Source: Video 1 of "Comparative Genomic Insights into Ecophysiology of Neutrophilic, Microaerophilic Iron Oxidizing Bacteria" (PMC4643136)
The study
The authors sequence and compare the genomes of two freshwater iron-oxidizing bacteria, Ferriphaselus amnicola OYT1 and Ferriphaselus strain R-1, and use light and electron microscopy to examine the extracellular iron oxides in their cultures. Both strains were already known to make twisted, ribbon-like iron oxide stalks containing polysaccharides.

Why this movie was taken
To follow live cells and their extracellular material over time. The text cites Video S1 for strain OYT1; the frames carry no label. Cells are in a glass microslide growth chamber in minimal medium (pH 6.2), with an iron sulfide plug as the iron source. Imaging is label-free differential interference contrast at 400x total magnification, in a single panel; grey relief is optical contrast, not a marker. Images were captured every 5 min, but whether every captured image is in the movie is not stated, so the total duration is unsure. No clock or scale bar is visible in the frames shown.

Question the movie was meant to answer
How do the cells behave in the chamber, and what extracellular material, if any, appears around them over time?

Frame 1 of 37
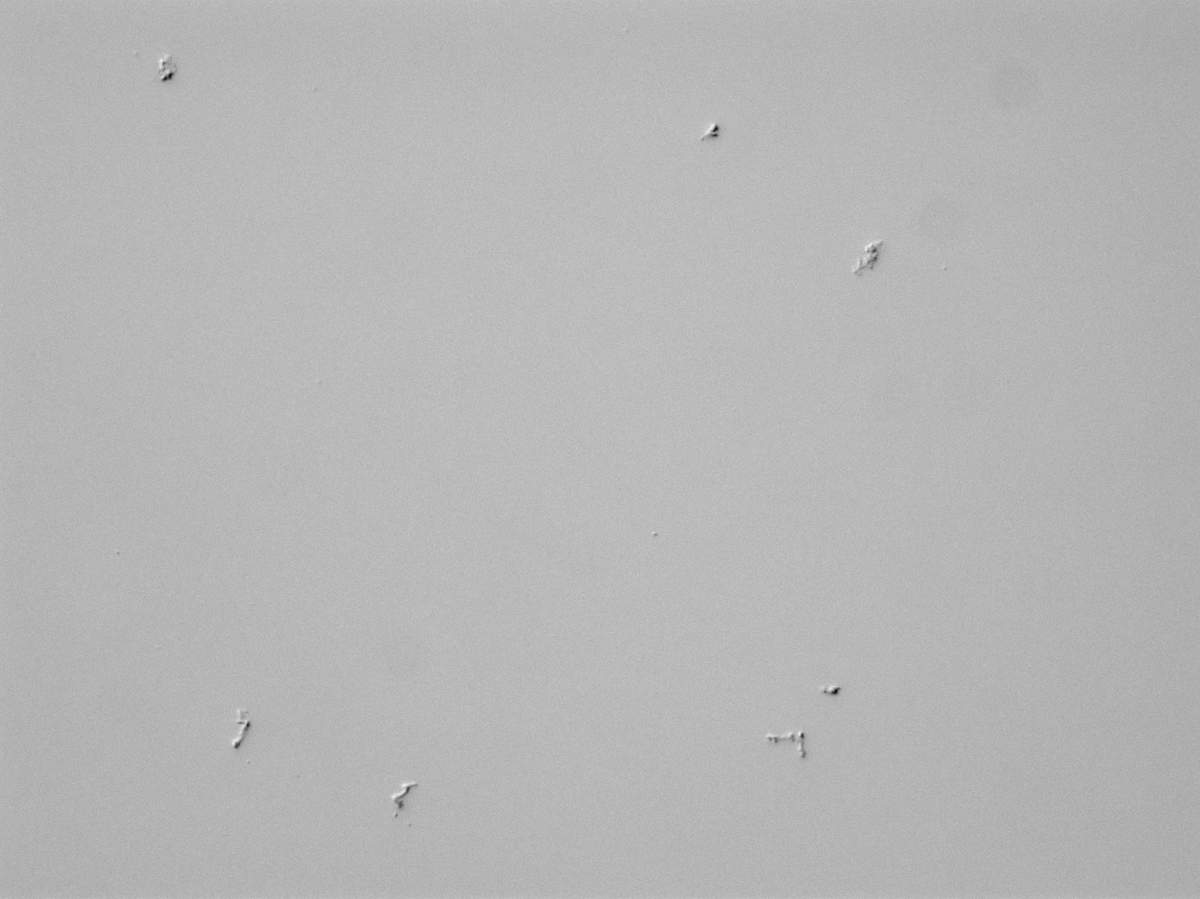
The system is a population of microaerophilic, iron-oxidizing bacteria, probably Ferriphaselus amnicola OYT1. In this group, cells gain energy by passing electrons from dissolved Fe(II) to oxygen, and they use that energy to fix CO2. Here the iron sulfide plug supplies Fe(II), and oxygen presumably diffuses in from the chamber's air-exposed side, so cells can grow only where both are available at low oxygen, before abiotic oxidation takes the iron. At pH 6.2 the Fe(III) they produce is poorly soluble and could encrust them. Known stalk formers avoid this by secreting the oxide with polysaccharide as a twisted ribbon, which lengthens behind the cell and records its path. The movie tests whether cells arrive, move, divide and lay down such material.

At the start the chamber is almost empty. A few widely separated clumps and short, kinked or branched pieces lie among tiny isolated specks, and no long ribbon extends from any of them. The pieces are probably stalk fragments or mineral aggregates carried over with the inoculum, perhaps with cells attached. Some specks could be single cells, but label-free contrast at this magnification cannot separate a cell from a mineral grain. Only later movement, division or stalk growth will show which are alive.

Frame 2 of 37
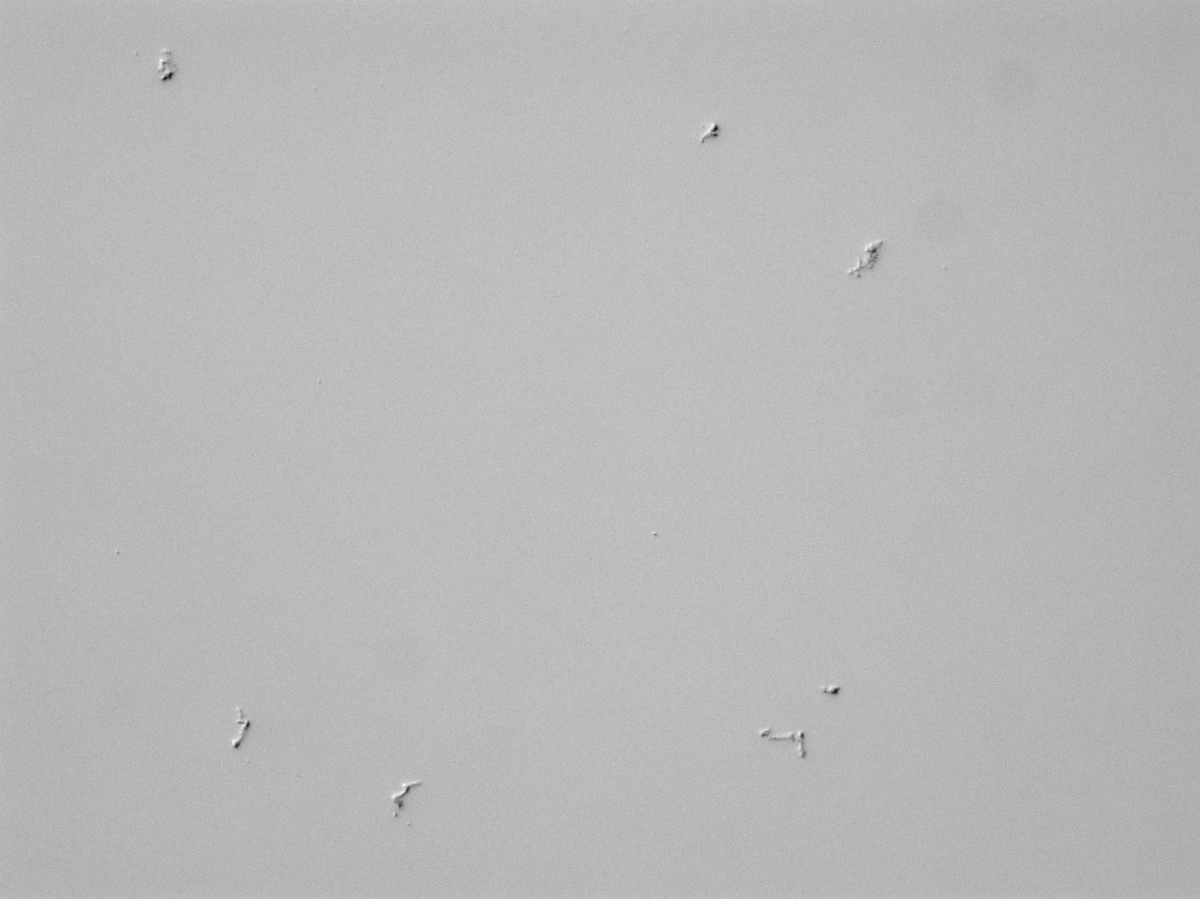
Six of the seven attached aggregates may be starting to change at their edges, which would fit live cells beginning to lay down or rearrange material there. The angular piece now reaches slightly farther at one free end, where a small knob sits at the tip of a thinner arm, while its corner and other arm stay put. The large irregular clump and the kinked piece also extend a little farther at one end, the short piece near the large clump has a more distinct, curved tail, and the loose tops of the upper clump and hooked piece change shape. Only the smallest piece, beside the angular one, is unchanged. Because the specks and the older parts of every piece hold their positions, drift of the whole field does not explain these local changes.

The knob could be a cell at the end of a nascent stalk, since in known stalk formers the cell leads as oxide and polysaccharide are deposited behind it. Shifting of a loosely tethered cell or mineral flake would look similar after one interval. No twisted ribbon or clear division is visible, and the persistent isolated specks show no sign of swimming or growth.

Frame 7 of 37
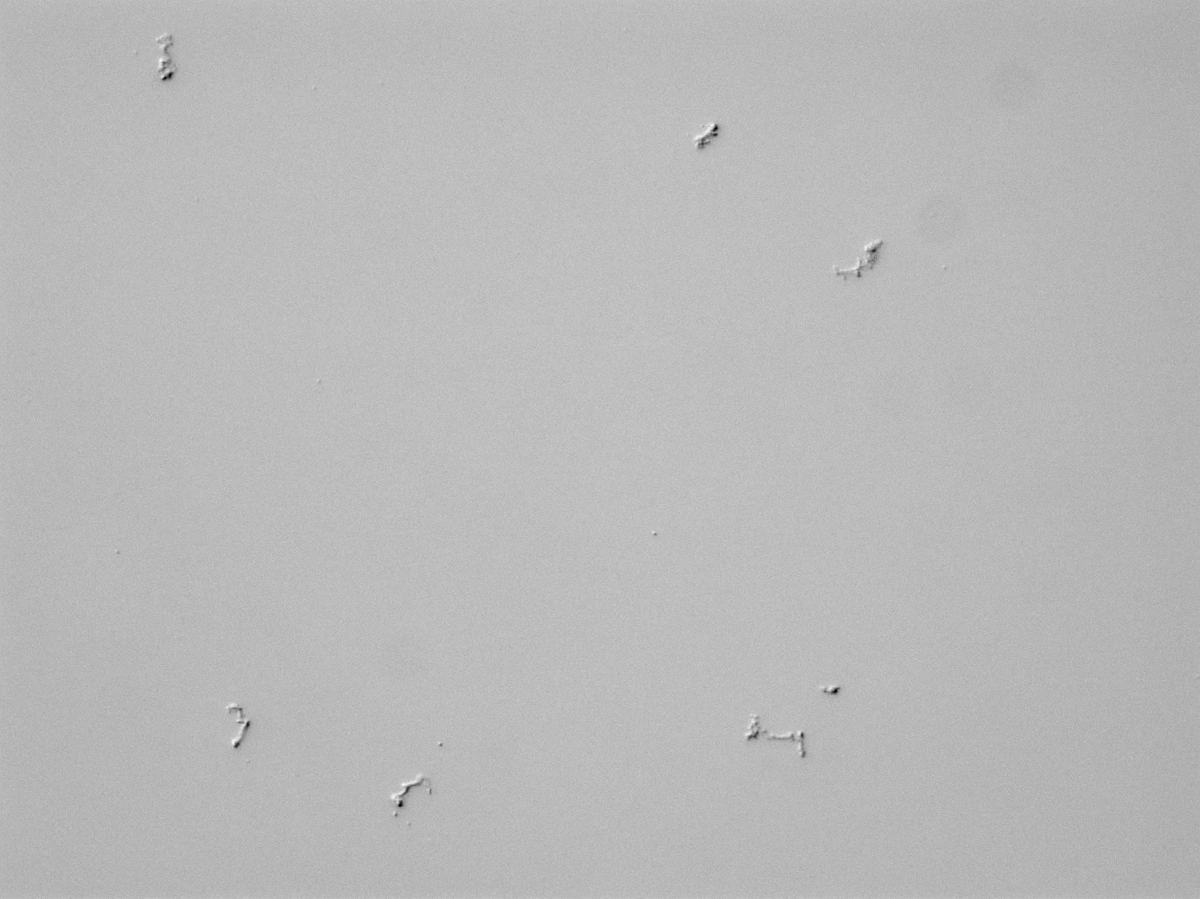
The attached aggregates are now lengthening steadily at one end while their older parts stay fixed, so cells are probably depositing extracellular material there. The angular piece keeps its corner and short arm, but its far end advances and builds an irregular, upright clump. The hooked piece and the upper clump extend from their tops, and the large irregular clump from its lower end. The kinked piece pushes out a thin tip that then bends back sharply. The short piece's tail thins until a knob dangles well below it, then the knob draws back against the piece by the end of the interval. So some movement on a soft tether does occur, but the lasting gains elsewhere, in different directions, are not explained by tethers or by a common flow.

This fits a cell at each growing tip oxidizing Fe(II) and leaving oxide and polysaccharide behind it, so a lasting bend may record a turn by the cell. The angular piece's forked end could follow a division, but a sister strain doubles in about 10 h (PMC11044966), so few divisions are expected this soon, and neither cells nor division is resolved. Abiotic precipitation alone would be expected to thicken surfaces more evenly.

A new speck appears near the kinked piece and stays put, perhaps a settled cell or mineral grain. Older isolated specks show no growth.

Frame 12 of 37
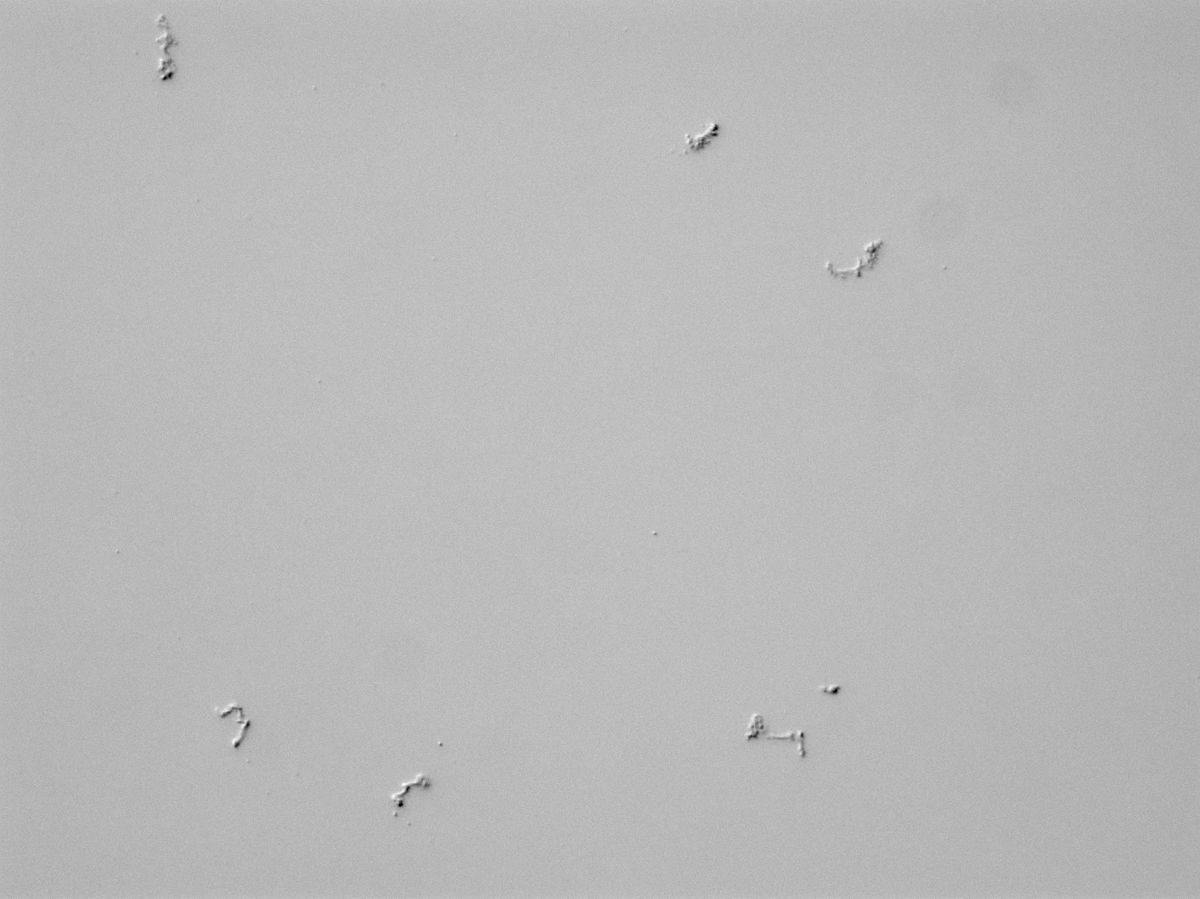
Material keeps building at the free ends of most attached aggregates, but it now curls, clumps and breaks into grains as much as it lengthens. The upper clump adds a second tuft beyond a narrow neck, the hooked piece's free end continues outward and bends down, and the large irregular clump's thin arm lengthens and turns upward. The short piece spreads a granular mass from one end, and a short row of separate grains appears beyond that end within one frame and then stays put. Older parts stay fixed, which again favours deposition by cells at the tips.

The grains need not mean failed stalks: F. amnicola also makes amorphous oxide clusters called dreads (PMC11044966). Dreads are short, many can surround one cell, and related marine strains seem to shed them easily (PMC5513912). A cell moving off and dropping such pieces could leave this row, though no cell is resolved.

The angular piece's forked end first reaches farther up, then folds back into a compact loop that holds, so soft new material probably collapsed on itself.

The kinked piece's bent thin tip is gone within one frame, leaving a compact knob, so it was probably a flexible strand or loosely held cell that folded back or detached rather than a fixed record of a turn. The small piece and the persistent specks do not grow, and no twisted ribbon is resolved.

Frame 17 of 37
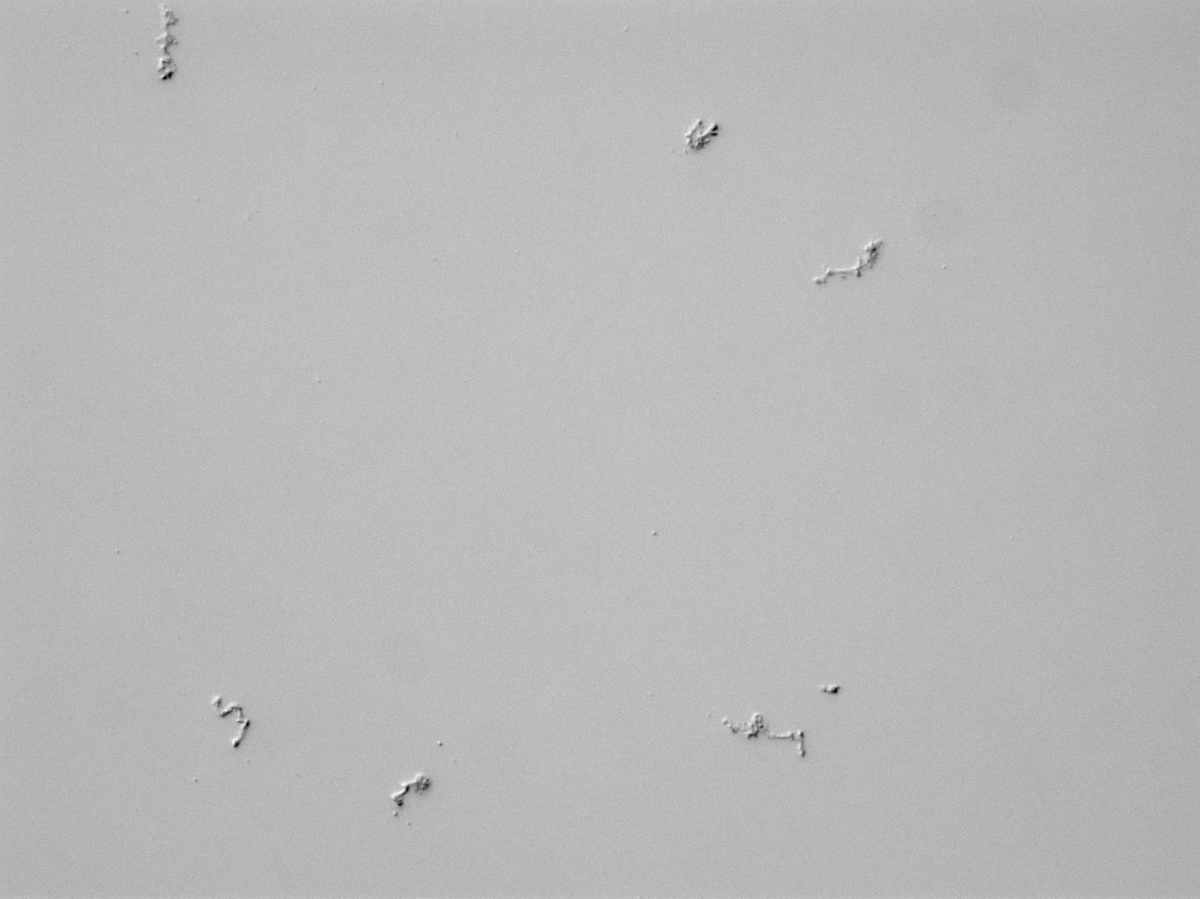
Deposition continues at the free ends, but the newest material seems soft enough to swing before it becomes a stable part of the structure. The large irregular clump's thin arm shows this best: its upturned end straightens within about one frame, then points downward and reaches slightly farther, while its base holds. I was therefore too quick to treat that upward turn as growth along a fixed path.

The angular piece sends a granular arm out from the side of its compact loop. It begins as faint grains, becomes a distinct arm one frame later and then lengthens, while the loop keeps its shape. So this is probably newly deposited material, laid by a cell leaving the loop, rather than the loop unfolding. The hooked piece's tip turns back upward and lengthens into a zigzag, the upper clump extends almost to the field edge, and the short piece curls a second arm up beside the first.

The kinked piece's knob gains granular material on its outer side and is visibly larger by the end, so cells there are probably still active even though that end has stopped advancing. Hydrated polysaccharide with little oxide would explain flexible tips on rigid older parts. The small piece does not grow. New specks settle, possibly cells, but neither cells nor a twisted ribbon is resolved.

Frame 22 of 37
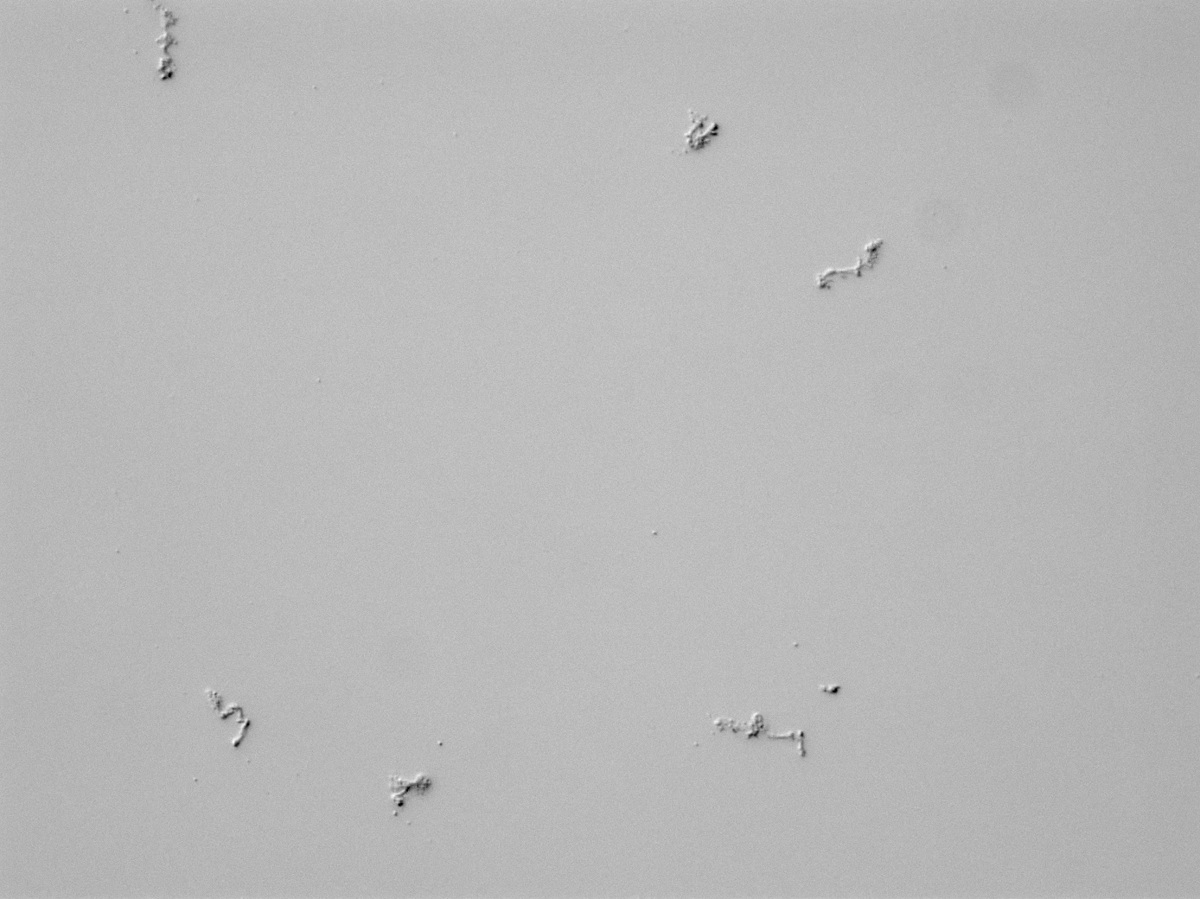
The growing ends now add material mostly as loose, granular, spreading masses. The hooked piece shows this most clearly: its rounded tip breaks up into a cluster of small grains that pushes gradually outward while the older bends hold. The angular piece's granular arm also broadens and reaches farther, and the short piece spreads grains around its arms and above them. The upper clump grows out to the field edge, so its leading tip can no longer be followed.

The kinked piece opens a second front. Faint grains appear along its upper arm, on the side away from the knob, and over the next frames spread down that side until a fan reaches the lower arm; the knob itself grows little. Cells may have moved from the knob back along the old deposit. Several cells each shedding short pieces of oxide would explain such a fan, but so would one cell turning often, or oxide crumbling.

The large irregular clump's thin arm first flips back up within one frame, then straightens, curls down and thickens without reaching outward, again fitting a flexible tip. Three specks appear briefly near the unchanged small piece and are gone one frame later, when a single speck sits close by and stays. Loose grains or cells are therefore moving through the chamber, but no cells or twisted ribbon are resolved.

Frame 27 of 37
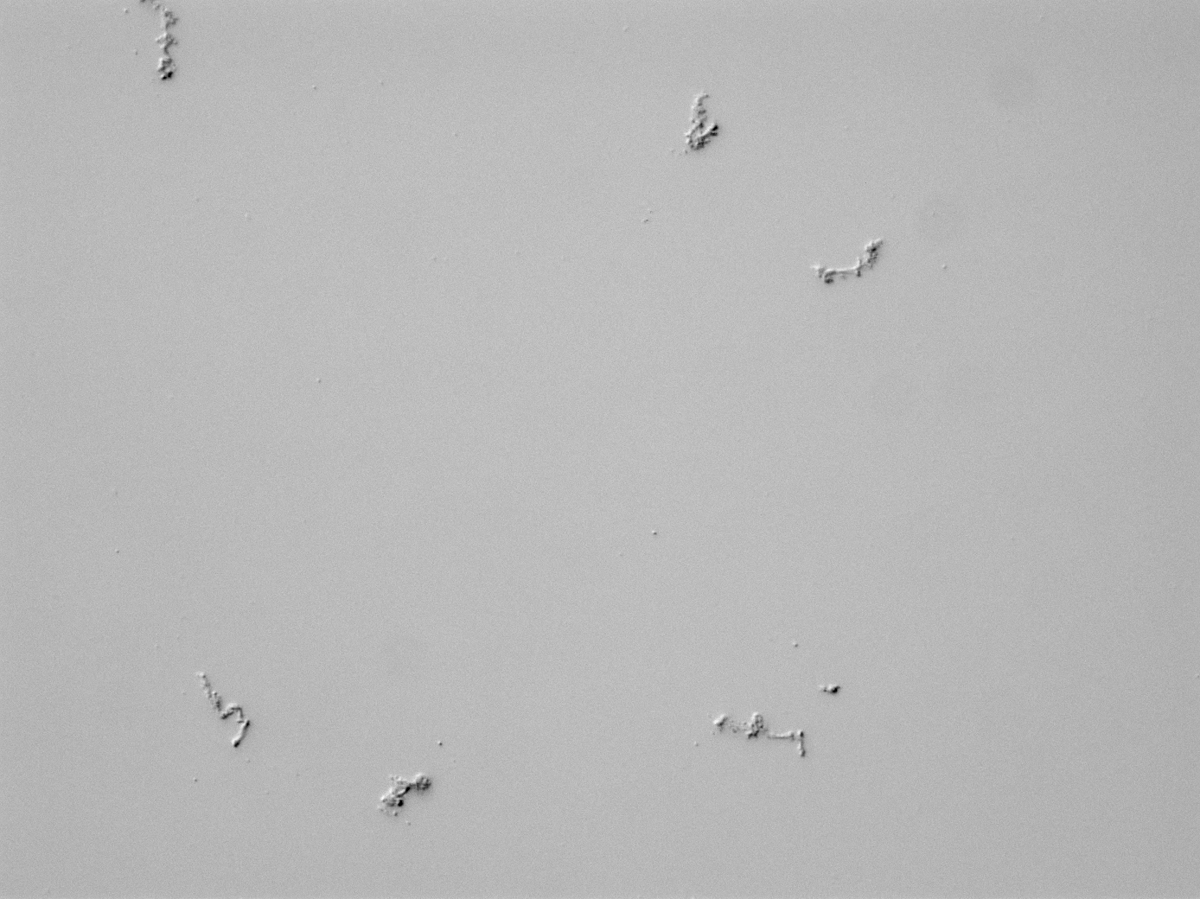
Growing ends again extend directed strands after the spreading masses of the last interval. The hooked piece's grain cluster draws out into a narrow, beaded strand that advances steadily away from its fixed bends, and the short piece sends a similar column up from its top, mostly early in the interval and more slowly afterwards, with its tip bending over at the end. Cells at these tips are probably moving forward as they leave oxide and polysaccharide behind, and beads would fit a cell that drops its oxide in successive small clusters. Soft material unfolding could add some of the length.

The kinked piece's granular fan instead fills in and pushes outward past the old lower arm as a thicker mass, as several cells depositing close together might do. The large irregular clump's end becomes two parts: new grains build out from the bend, on the upper side, while the downturned tip draws up into a compact knob. Growth has thus restarted from the bend, and the knob may be a cluster left behind. The angular piece's arm gathers into a knob without reaching farther.

Tiny specks appear between the short piece and the large clump at the end, possibly arriving cells or loose grains. The small piece remains inactive, and beads cannot be equated with cells or a twisted ribbon.

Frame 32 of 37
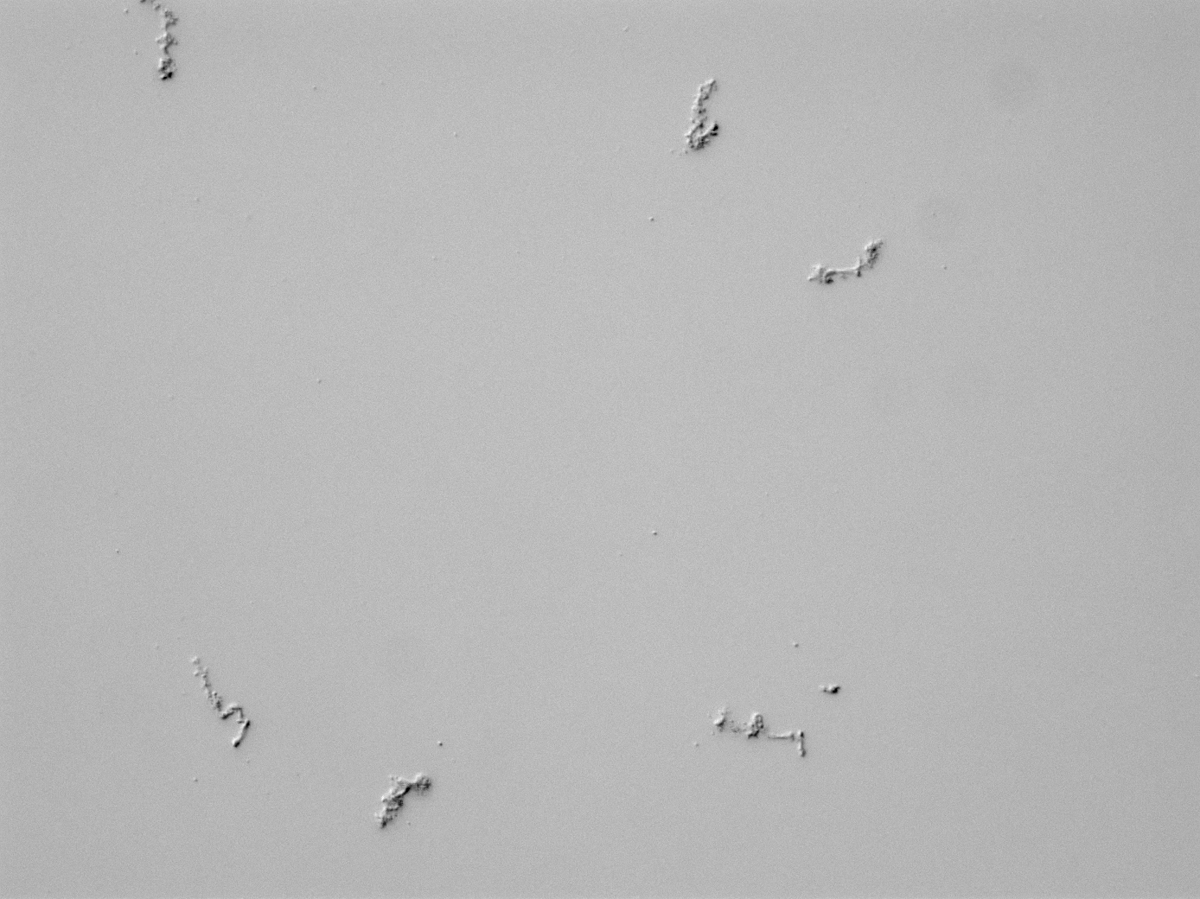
The cells repeat a pattern seen earlier in the hooked piece: loose granular masses draw out into directed strands. The kinked piece's fan narrows over successive frames into a pointed column reaching away from the older arm, so the thickening I described last time was not its settled form. Several cells at that margin may now be moving roughly the same way, or soft polysaccharide-rich oxide may be gathering together. The hooked piece's beaded strand keeps advancing gradually along its existing line, and the short piece's column lengthens and leans to one side. Their bases hold, which again favours deposition at the free ends.

The large irregular clump's compact knob does not move, while the newer grains beside it thicken and push a small tip outward. Once a soft end has compacted it seems to stay fixed, and growth passes to the younger material. The angular piece's end knob also holds until late, when faint grains begin to rise from its top.

Only one clear speck remains near the short piece, slightly displaced, so at least some of that material was loosely held. The small piece remains inactive, and neither cells nor a twisted ribbon is resolved.

